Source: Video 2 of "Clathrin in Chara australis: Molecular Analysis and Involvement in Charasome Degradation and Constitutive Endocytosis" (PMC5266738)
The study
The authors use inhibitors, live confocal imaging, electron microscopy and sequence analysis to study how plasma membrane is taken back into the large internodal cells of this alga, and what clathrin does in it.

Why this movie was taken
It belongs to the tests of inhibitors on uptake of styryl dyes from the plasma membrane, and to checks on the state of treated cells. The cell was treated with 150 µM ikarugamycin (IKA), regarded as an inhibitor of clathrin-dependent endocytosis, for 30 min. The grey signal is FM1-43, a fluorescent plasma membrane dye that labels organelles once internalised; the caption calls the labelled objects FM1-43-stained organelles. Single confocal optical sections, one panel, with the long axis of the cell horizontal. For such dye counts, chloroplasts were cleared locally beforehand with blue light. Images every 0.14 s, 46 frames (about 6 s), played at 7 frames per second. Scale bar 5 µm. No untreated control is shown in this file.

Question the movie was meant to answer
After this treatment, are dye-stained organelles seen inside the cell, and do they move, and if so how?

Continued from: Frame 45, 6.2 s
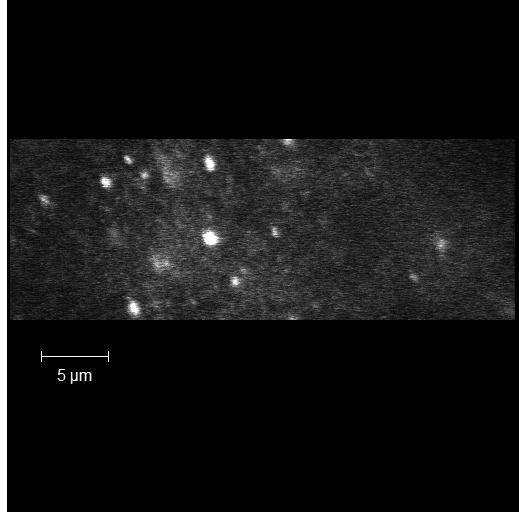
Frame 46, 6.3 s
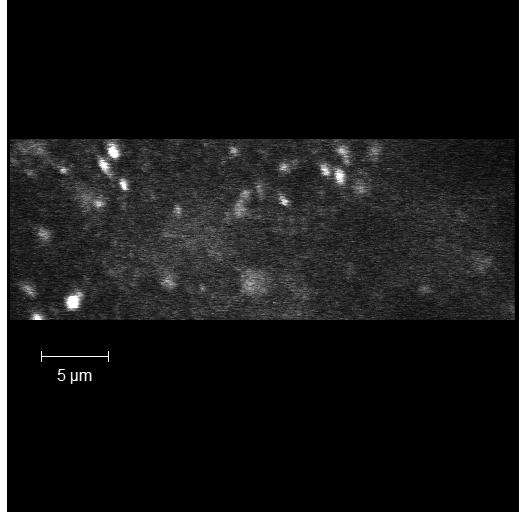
The treated cell is still streaming in this last image, and the stream has again largely replaced its upstream organelles within 0.14 s. The brightest organelle probably continued at near 45° for about 4.6 µm (33 µm/s) and left focus, since its best match is a broad haze. That is a little more than its last step of about 4 µm but still short of the 6 µm before it, so its slowing may have been partly sustained.

Downstream, two dim organelles keep their unequal speeds: one advances about 3.3 µm (23 µm/s) while blurring, its neighbour only about 1.3 µm (9 µm/s). This repeat supports shear between layers or unequal coupling to the actin bundles.

Two fresh groups near the upper edge could each have entered in one fast step. The brilliant body now near the lower edge has no secure source; only a faint haze at the upstream end, some 6.4 µm back on a near-45° heading, could have supplied it, unless it crossed that end or rose into focus.

In this cell, stained organelles are present and still actively moved to the end; how much ikarugamycin reduced uptake cannot be judged without a control.

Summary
In *Chara* internodal cells, myosin-coated organelles are known to move along subcortical actin bundles and drag the endoplasm with them. FM1-43 marks organelles that have probably received membrane taken up from the surface. In this ikarugamycin-treated cell, a few stained organelles were visible at 0.0 s and about 20 bright ones by 0.6 s, partly delivered by the stream and largely because labelled endoplasm already in the field came into focus. From then to 6.3 s, every securely matched organelle moved in the same general oblique direction. Most speeds were 10-23 µm/s. Faster matches, mainly upstream and best supported from about 3.1 s, reached 32-35 µm/s, and apparently about 40 µm/s at 5.9-6.0 s; line-by-line scanning probably inflates the fastest values by a fifth to a third. Slow organelles persisted beside fast ones, including the row seen at 5.0-5.3 s, probably because they lay in different layers or were unequally coupled to actin. Visible numbers peaked near 0.8 s, were low near 2.7-2.9 s and lowest at about 4.1-4.6 s, when the upstream third was almost empty, then rose from 5.0 s and were high again at 6.3 s. Delivery by the stream and movement through the focal plane explain this patchiness better than uptake or dye loss within seconds. Streaming did not visibly fail.

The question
Yes: after 30 min in ikarugamycin, stained organelles are present, and they move by fast, directed streaming. The movie answers this clearly for one cell. Presence shows in single images, such as 1.1, 5.2 and 6.3 s; motion needs consecutive images, best around 0.6-1.1, 2.2 and 5.9 s. Widely spaced frames cannot show it, and at the highest speeds matching between images is less certain. The shared direction and speed fit actin-myosin transport, not diffusion, although neither actin nor myosin was imaged; in this alga, 100 µM cytochalasin D arrests streaming (PMC8211606). The movie does not show how much uptake was reduced, when the dye entered or by which route: there is no control, and its changing counts do not measure uptake. A later study reports that at least 100 µM ikarugamycin significantly reduces FM dye uptake in *Chara* (PMC8211606), which is compatible with the stained organelles that remain here.

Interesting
First, neighbouring organelles differ two- to fourfold in speed. This could reflect shear between layers or unequal myosin attachment. The spread is well supported, its cause is not. Fast imaging at several depths with labelled actin would separate these.

Second, a row of about three organelles, roughly 1.5 µm apart, moved slowly along its own length at 5.0-5.3 s, then dispersed. It may mark a shared actin track. Confidence is moderate to low: each member landed near its neighbour's former place, although an isolated organelle ahead kept a similar pace. Faster imaging with an actin marker, and mild actin disruption, would test it.

Third, some bodies are large, two-lobed or paired (0.7, 5.2 s), and one pair kept its spacing for several steps. They could be endosomal clusters, perhaps altered by the drug, or chance neighbours. Confidence is low, and no fusion was seen. Untreated cells, trans-Golgi and endosome markers, and electron microscopy would help.

